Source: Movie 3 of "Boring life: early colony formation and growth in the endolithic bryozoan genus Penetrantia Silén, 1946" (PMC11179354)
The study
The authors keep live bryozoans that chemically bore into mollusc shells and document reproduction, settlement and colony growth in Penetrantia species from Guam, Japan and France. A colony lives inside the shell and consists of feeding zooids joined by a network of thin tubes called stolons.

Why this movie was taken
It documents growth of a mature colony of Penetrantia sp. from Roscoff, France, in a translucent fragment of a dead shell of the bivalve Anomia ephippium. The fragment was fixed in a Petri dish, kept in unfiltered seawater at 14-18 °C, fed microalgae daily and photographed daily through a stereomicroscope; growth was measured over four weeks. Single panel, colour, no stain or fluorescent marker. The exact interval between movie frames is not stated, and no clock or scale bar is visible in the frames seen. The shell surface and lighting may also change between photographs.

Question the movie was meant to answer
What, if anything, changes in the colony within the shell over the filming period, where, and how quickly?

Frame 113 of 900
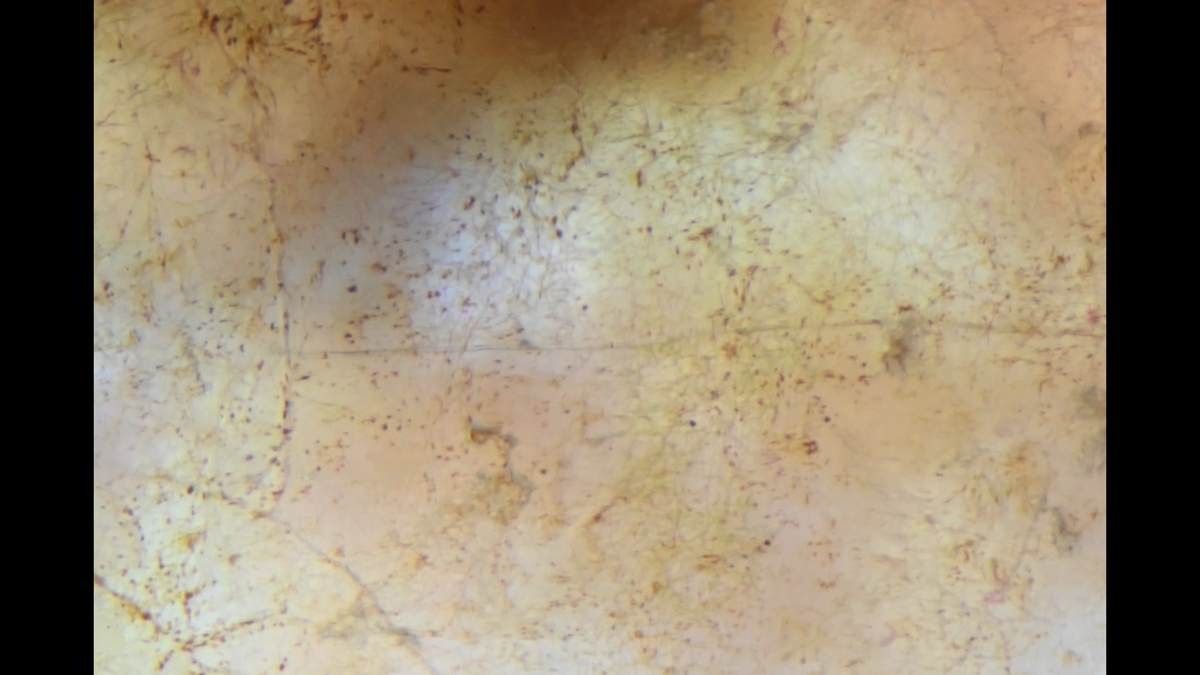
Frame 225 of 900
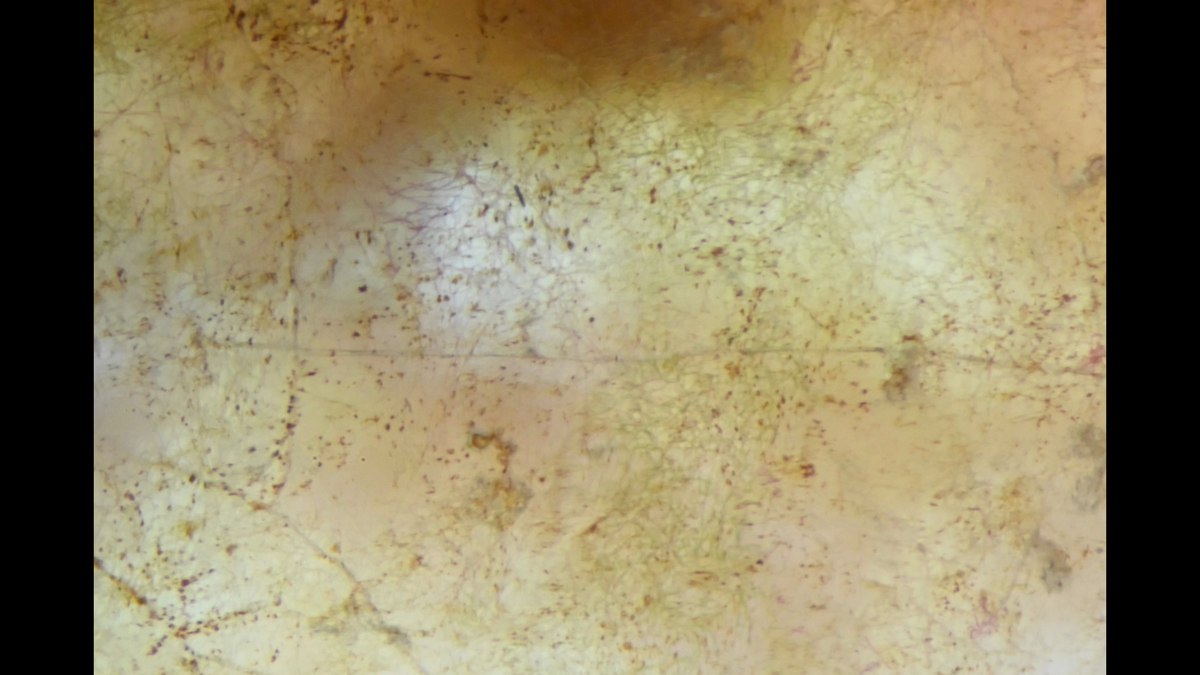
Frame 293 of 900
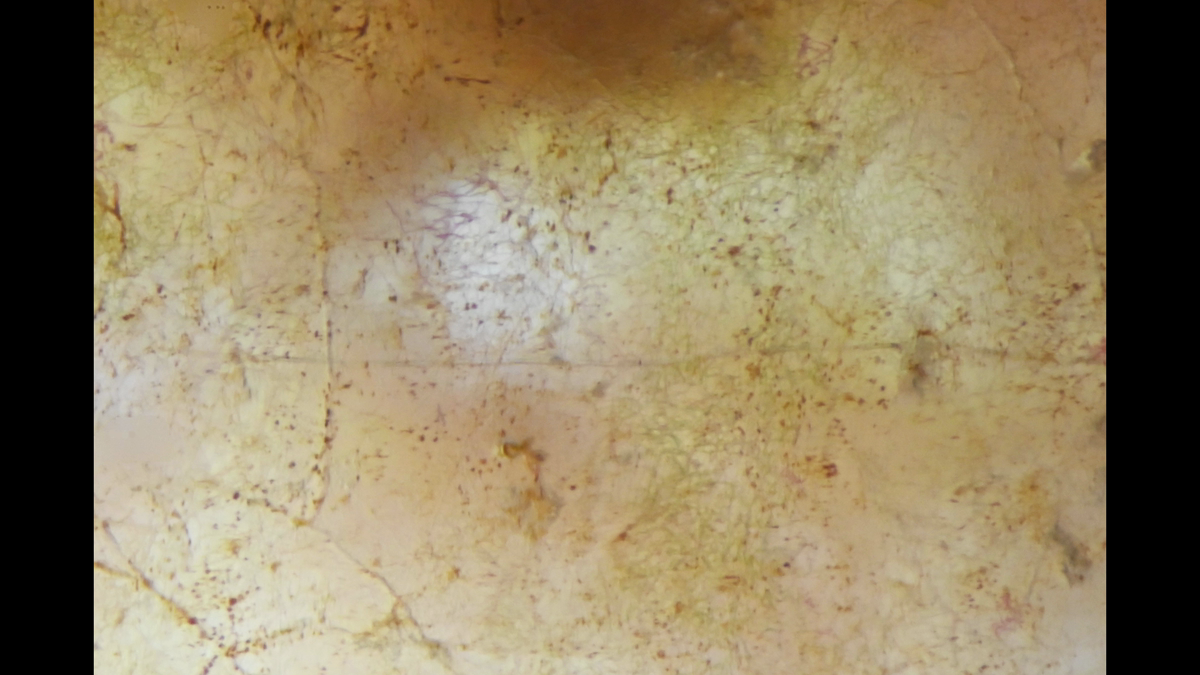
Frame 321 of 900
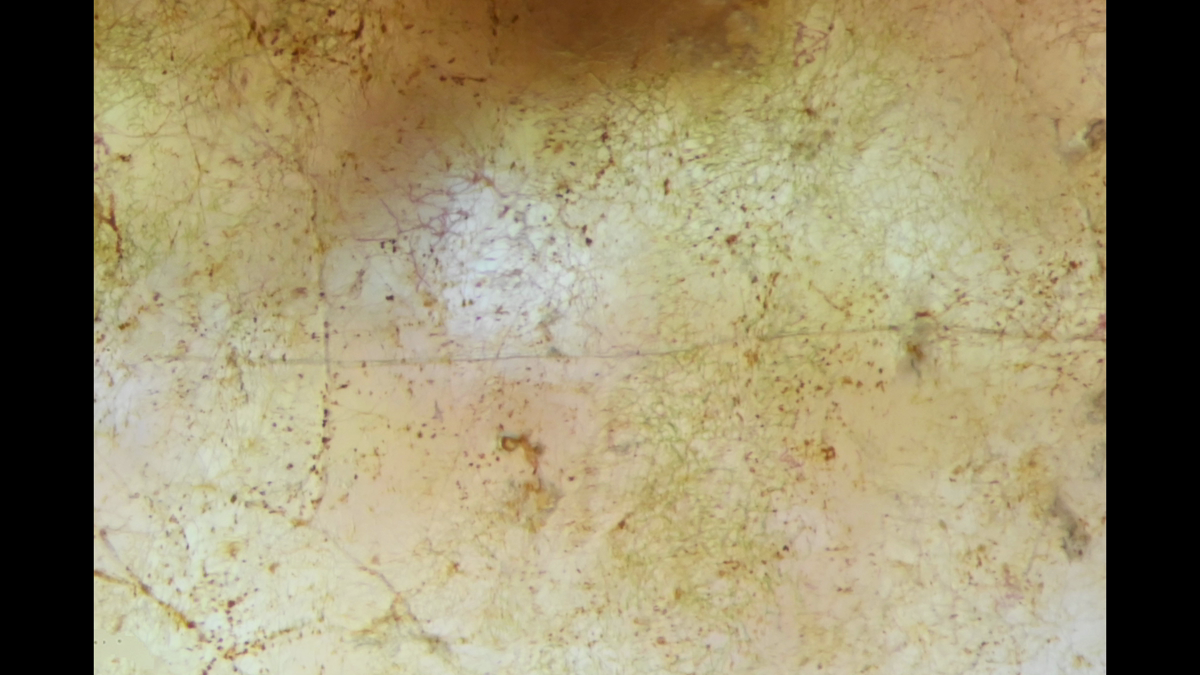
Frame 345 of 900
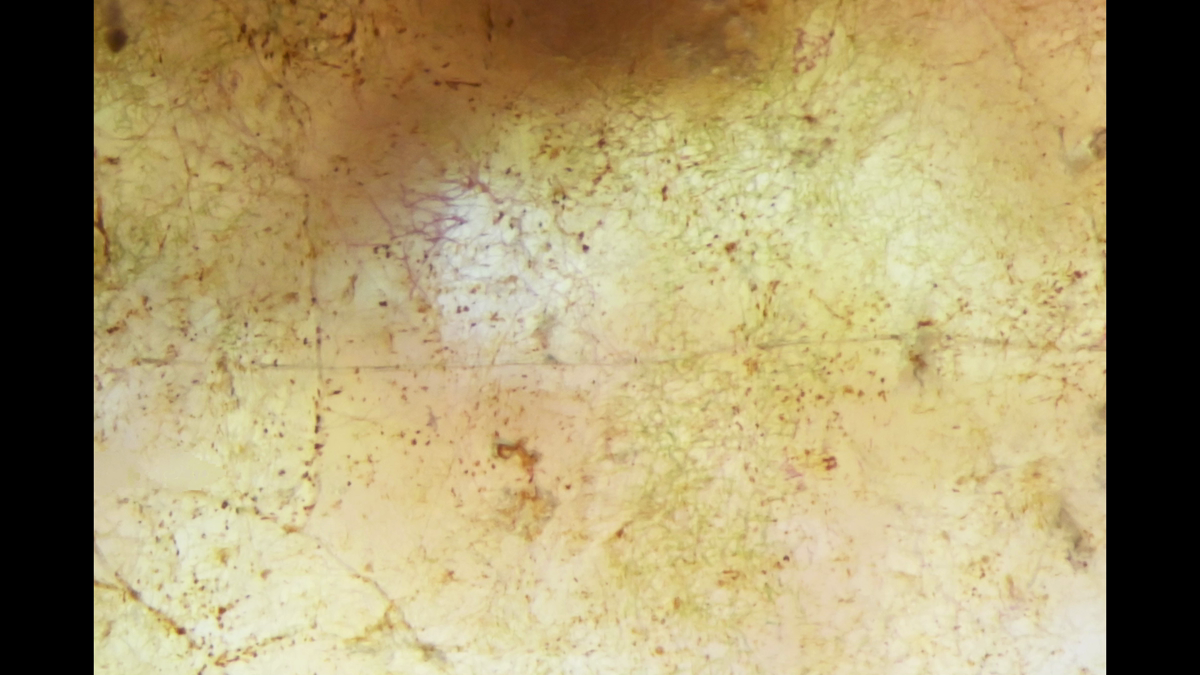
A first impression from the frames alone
Probable zooid develops in sequence: swelling on the stolon, separate body, plateau, then a rimmed pale oval. Seen: a triangular swelling forms well behind the moving tip. A dark body then grows beyond it through about frame 431, levels off, and shows a smooth pale oval in the same place from frame 837 to 885. Established: Penetrantia zooids are stalked, sit beside the stolon and have an operculum. Inference: a base-first order, with a long delay between reaching full outline and opening, would separate chamber excavation from breaking through the surface. The oval could be retouching, because smooth patches occur elsewhere in the movie, including beside this part of the stolon around frame 51.

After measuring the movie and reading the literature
A boring bryozoan zooid forms, then apparently opens
In one bud inside a shell, a side swelling on a bryozoan's stolon appears to become a new feeding unit and later to show a smooth tan lid-like oval, a sequence the source paper already describes; the film cannot show whether digging was finished before it opened.

Penetrantia spreads through shell by a stolon that buds feeding zooids from its sides. The question was whether one can be seen forming, and whether its chamber is finished well before it opens.

First, what could not be tested. The film cannot show depth, the photographs are undated, and no lid or tentacle is seen moving. Everything concerns one bud of one colony.

The order of appearance is there, in 1 of 1 new bud followed. The film is 41 still photographs held for about 22 frames each. A triangular swelling appears on the stolon in photo 3, behind a tip already well ahead. An extension grows from it from photo 8, and a dark body is broad by photo 20, frame 431. In the last three photographs, from frame 837, a bounded tan oval lies on the growth-facing side of the body.

The levelling-off is weaker than first reported. At one threshold the dark area is flat over photos 20-38; at a stricter one it falls and at a looser one it rises, both significantly, and adaptive measures tend to fall. What remains is that no large widening follows photo 20.

Retouching is a real concern, since photos 3 and 15 carry smears. But those are almost textureless and last one photograph each, whereas the oval keeps more texture and lasts three. Loss of surface cover is harder to dismiss, because the other half of the body brightens too. An aperture with its operculum is still the best reading: one older body on this stolon has a similar disc by eye, the paper figures yellow-tan apertures in this species, and the one Guam bud filmed to opening shows the same order.

The larger inference, that excavation is separated from breaking through, is not shown. The authors describe the bud elongating downward while the aperture starts to break through. Their CT of the Guam colony points the same way: two shallow buds already mark the surface, and only the oldest is deep. That is another species, but it is the only depth evidence seen.

The source paper already gives the sequence and a 31-day duration, citing this movie. A related borer, Immergentia, is described as digging under a sealed aperture. What is left is a possible pause in surface widening in one bud, not robust to how it is measured.

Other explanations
1) Retouching or a removed overlay makes the oval: about 10%. For: smooth interior; real smears in photos 3 and 15. Against: those are nearly textureless (SD 0.7-1.5) and last one photo each; the oval keeps SD 3.3-3.8 and lasts three. Flat-area detection found smears in photo 3 and no large flat area at the oval.
2) Surface film, algae or loss of cover changes how the body looks: about 12%. For: algal cover changes, smooth pale patches lie nearby, and the right half of the body brightens too. Against: a bounded oval on the body, convex towards growth.
3) Dark body is another endolith or detritus: about 4%. Against: ordered appearance beside the swelling, persistence.
4) Lighting or focus: about 3% for the oval, since specks beside it stay sharp; but lighting clearly affects the area measure.

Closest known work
Nearest: PMC11179354, the source (opened): same specimen, same sequence, 31 days. Left as new: only an apparent pause in surface widening between photos 20 and 38 in one bud, which is threshold-dependent. PMC11686985 (passages opened): Immergentia; borehole dissolved basally while the aperture 'remains sealed until it breaks through', about 12 days from bud to zooid; different genus, no plateau measured. PMC10689564 (passages opened): aperture shape, width and growth-facing side; static anatomy. PMC11024686: seen in searches, not opened. Four searches gave nothing closer.

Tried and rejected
Feature registration gave no output; global phase correlation gave implausible shifts; local template matching worked, scores 0.51-0.96, weakest early. A first crop of the older body was misplaced and replaced. The clean plateau of my first report rested on one threshold and is withdrawn after a check. The gradual pale spot is withdrawn as evidence: by eye only. Overlay fading was tested and not found. Photo counts do not settle the 31 days: swelling to oval is 36 photos, photo 8 to oval is 31, and intervals are not stated.

